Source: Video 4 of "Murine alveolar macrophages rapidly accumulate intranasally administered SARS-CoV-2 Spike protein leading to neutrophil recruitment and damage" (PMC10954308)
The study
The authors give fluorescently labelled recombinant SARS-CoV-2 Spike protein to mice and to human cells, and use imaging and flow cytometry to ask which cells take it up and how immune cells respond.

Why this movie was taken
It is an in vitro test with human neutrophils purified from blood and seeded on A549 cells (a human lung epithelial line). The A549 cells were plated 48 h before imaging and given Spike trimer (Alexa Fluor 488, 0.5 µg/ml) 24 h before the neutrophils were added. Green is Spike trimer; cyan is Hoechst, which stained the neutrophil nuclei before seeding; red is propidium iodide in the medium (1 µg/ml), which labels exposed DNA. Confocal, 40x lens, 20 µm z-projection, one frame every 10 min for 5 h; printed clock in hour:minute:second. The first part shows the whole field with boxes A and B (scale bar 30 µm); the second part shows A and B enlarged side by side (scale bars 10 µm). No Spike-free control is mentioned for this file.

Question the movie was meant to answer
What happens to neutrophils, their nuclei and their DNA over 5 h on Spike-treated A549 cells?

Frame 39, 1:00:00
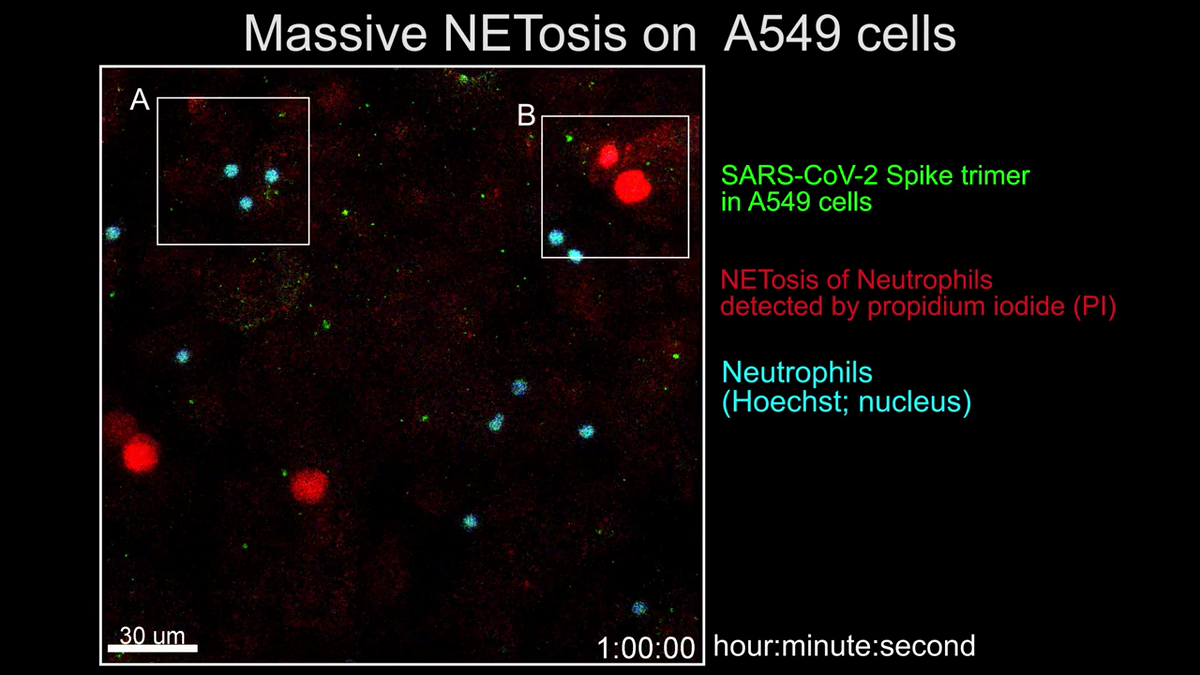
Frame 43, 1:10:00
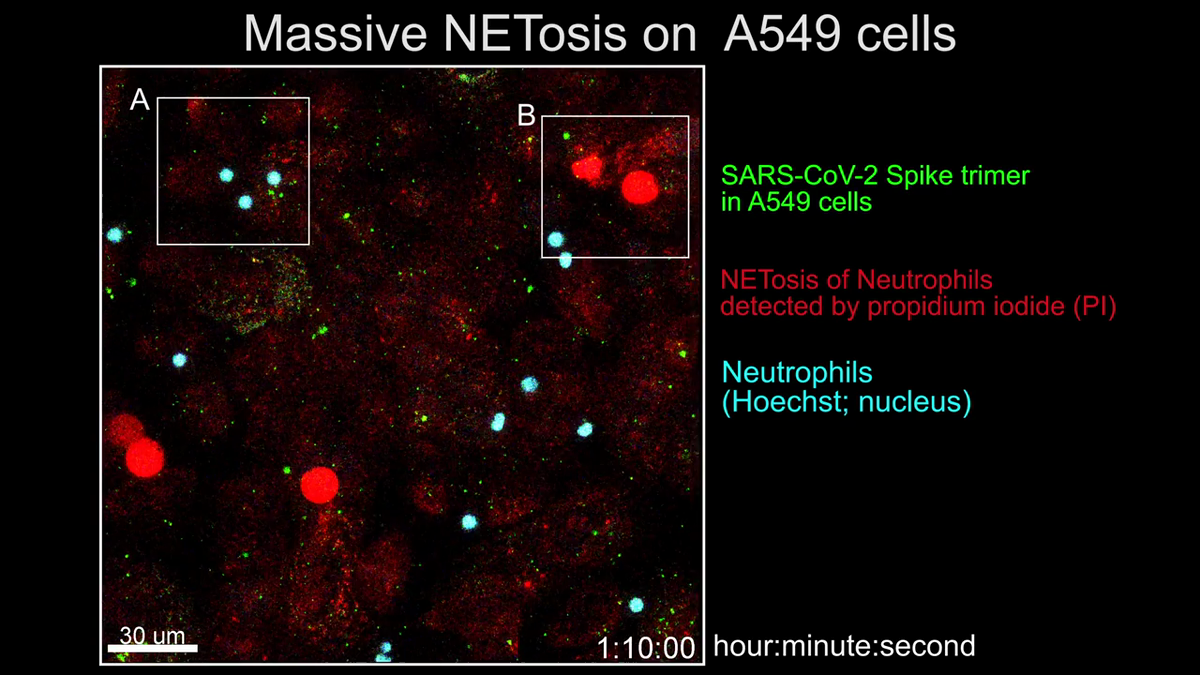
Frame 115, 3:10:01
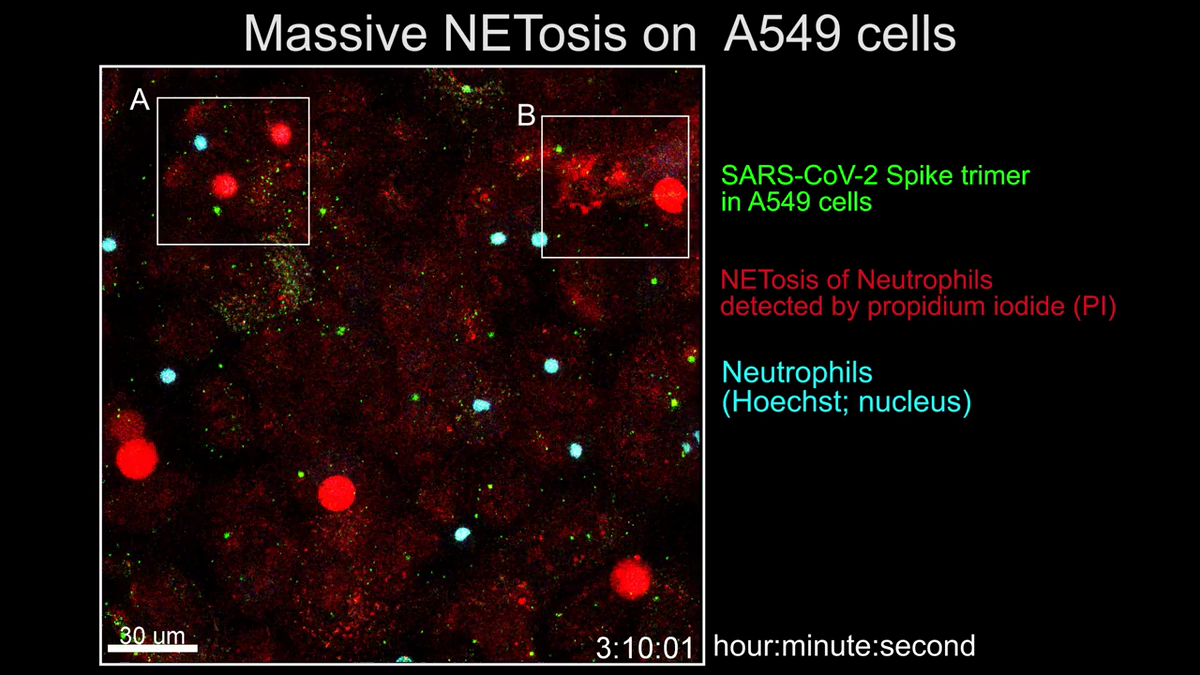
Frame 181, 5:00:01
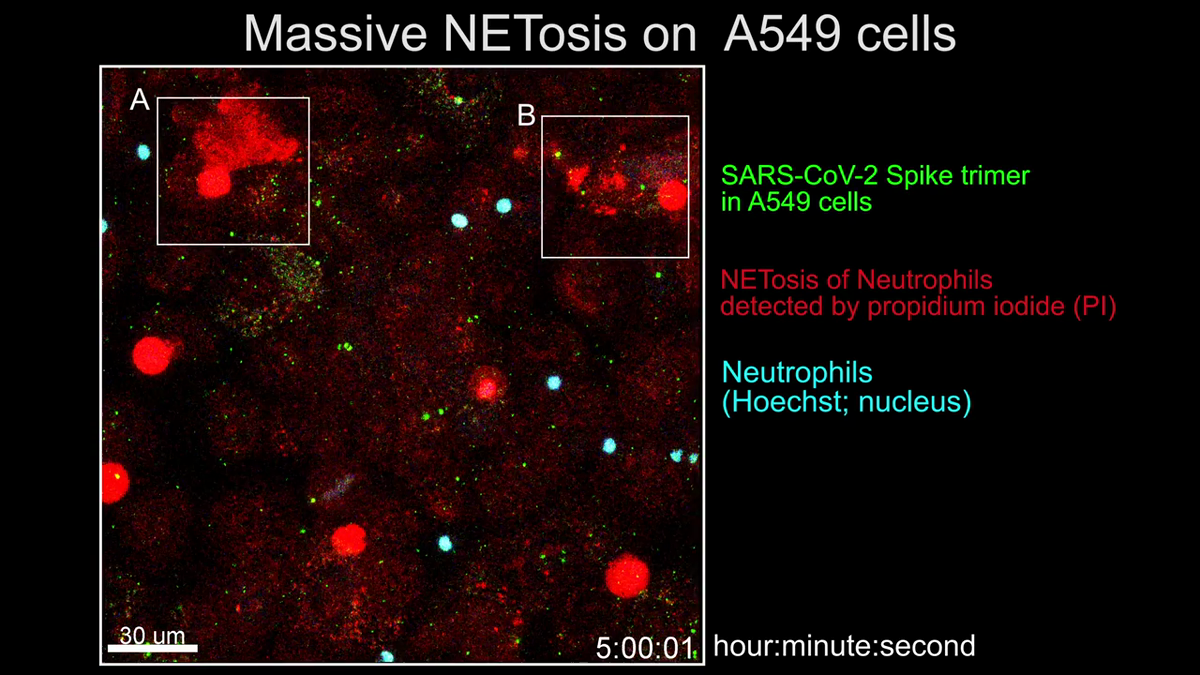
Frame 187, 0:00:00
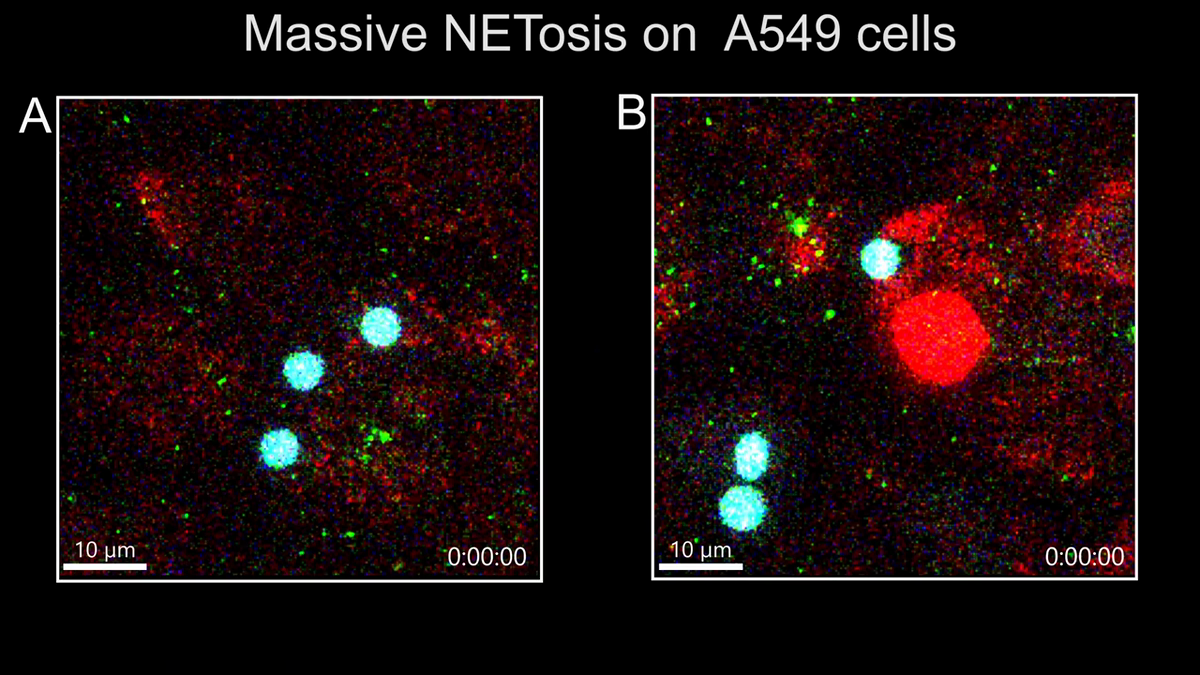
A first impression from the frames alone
Several neutrophils pass through a 'compact core in a PI halo' stage, so PI enters before the chromatin has loosened. Seen: four of the six newly PI-positive cells show PI on a nucleus that is still about 5 µm wide and Hoechst-bright. A dimmer, cell-sized PI halo surrounds the core in three, and one-sided PI-rich expansion follows in lower box A. The halo later fills in the lower-right and left cells, while the central cell keeps core and halo to 5:00. Inference: the halo may be chromatin leaking out of a compact nucleus, PI on cytoplasmic RNA, or granule-associated staining. The order resembles lytic death with secondary decondensation more than the textbook NETosis sequence, and it differs from the PMA order in PMC6138659.

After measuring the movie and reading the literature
Dye enters dying neutrophils before nuclei swell
In four of six dying human neutrophils in this movie, a dye that only enters leaky cells reached a nucleus that was still small, and in three of those four the nucleus spread out later; the same leak-first order is already published for neutrophils given a calcium ionophore.

A neutrophil dying by PMA-type NETosis loosens its chromatin first, and the swelling chromatin helps burst the cell (PMC6138659). The first reader proposed the reverse here: PI enters while the nucleus is compact.

The tests that went against this, or could not be run, come first. There is no Spike-free field, no RNase and no faster imaging. In two of six dying cells the order is unknown, because the PI body is already about 6.7 um wide when measured. In a third, the central cell, the nucleus loosens for about 40 min before PI arrives, is compact again at PI entry, and does not swell afterwards.

What remains is a count: in 4 of 6 cells the nucleus is compact at first PI. I measured Hoechst spread by a method that ignores brightness. A live nucleus gives a half-signal radius of 1.56-1.70 um, and 1.72 when dimmed twelvefold. At PI entry the four cells gave 1.55, 1.90, 1.42 and 1.63 um. In 3 of 4 the chromatin then spread, to 2.52, 2.97 and 2.29 um, over 60-90 min, with no swelling beforehand. Growth of the PI disc alone would not have shown this, since in lower A PI widened while Hoechst did not.

All four cells have a PI halo about 10-13 um wide. In lower right it is 2-3 um off-centre, so it is not glare there; in the central cell glare remains possible. What fills it is open. At entry the halo is Hoechst-poor in 2 of 4 cells (ratio to PI 0.03 and 0.09) but Hoechst-bearing in the other 2 (0.72 and 0.48). Ten minutes later it is Hoechst-poor in 4 of 4. This leans towards cytoplasmic RNA, weakly, because the core's own Hoechst/PI also falls to that level as PI accumulates.

The paper calls these cells likely NETosis and does not discuss order. Fig. 5D shows one further cell with PI inside a round body before release. The paper cited for the imaging protocol, PMC5423591, already reported leak-first DNA release with the same two dyes under ionomycin, and contrasted it with PMA.

So this is a known kind of event in a new setting, counted in one field. Membrane pore, secondary decondensation and any role of Spike are inference. The practical caution is narrow: in at least these four cells, PI-positive did not yet mean released DNA.

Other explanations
1. Halo is chromatin, or nuclear DNA with Hoechst, leaking from a compact core (about 30%). For: Hoechst-bearing halo at entry in 2 of 4 cells; core Hoechst/PI itself falls to halo levels; halo later fills in lower right and left. Against: Hoechst-poor halo at entry in the other 2, while their cores still hold Hoechst. The central patch may include the core's edge.
2. Ordinary swelling-first NETosis missed at 10-min sampling (about 20%). For: central nucleus r50 rose from 1.67 to 2.06 um before PI; upper A and box B are already larger or dim when first PI-positive. Against: no prior swelling in 3 of 4, with the core still compact 10 min after entry in all 3 (1.67, 1.52 and 1.33 um).
3. Glare or defocus around a saturated core. Unlikely for lower right (2.2-2.9 um off-centre); not excluded for the central cell (fuzzy, near-concentric) or lower A.
4. PI on granules (under 5%): diffuse appearance only, untested.
5. Spontaneous or light- and dye-induced lytic death, unrelated to Spike: cannot be judged without a control field.

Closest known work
PMC5423591, opened, nearest: Hoppenbrouwers 2017, cited by the source as the basis of this imaging protocol. Same: neutrophils with Hoechst and PI by live confocal. With ionomycin, nuclei became PI-positive within 15 min and DNA then slowly leaked out; with PMA, swelling came first. Left as new here: the same order without ionophore, on Spike-treated A549 cells (4 of 6), and the PI halo with its Hoechst content, neither described in the passages read.
PMC6138659, opened: Neubert 2018, chromatin swelling precedes and drives membrane rupture with PMA; the three phases of decondensation also seen with LPS and ionophores. Opposite order.
PMC10776763, opened: aging mouse neutrophils swell and become PI-positive by gasdermin-E lytic death; no nuclear order in the passages read.
PMC10418979, opened: fixed-cell stages with PMA and A23187; no live PI order in the passages read.
PMC7132277: not in the open collection, not compared.

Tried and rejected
PI-width growth as proof of swelling: rejected, since in lower A PI width grew from 5.1 to 7.2 um (2:30-3:00) while Hoechst stayed 4.0-4.3 um; replaced by Hoechst r50 with a dimming control. Nuclear shrinkage at PI onset: rejected, since half-max area also falls in the dim 1:00 frame. A check's 6.0 um Hoechst width for the left cell at 3:20 was not borne out by half-max area or r50. Half-max radial width failed at low Hoechst signal in two frames. Automatic tracks of upper A and live neutrophil 1 jumped to other objects; upper A was remeasured by hand-set positions. The lower-A Hoechst ring was contaminated by a neighbour; sector patches were used. In lower right and left the later halo patches (from 1:50 and 3:50) overlap the spreading core and were not used as halo. Searches gave no direct match in the titles and openings listed for Spike live imaging or a PI/RNA halo.

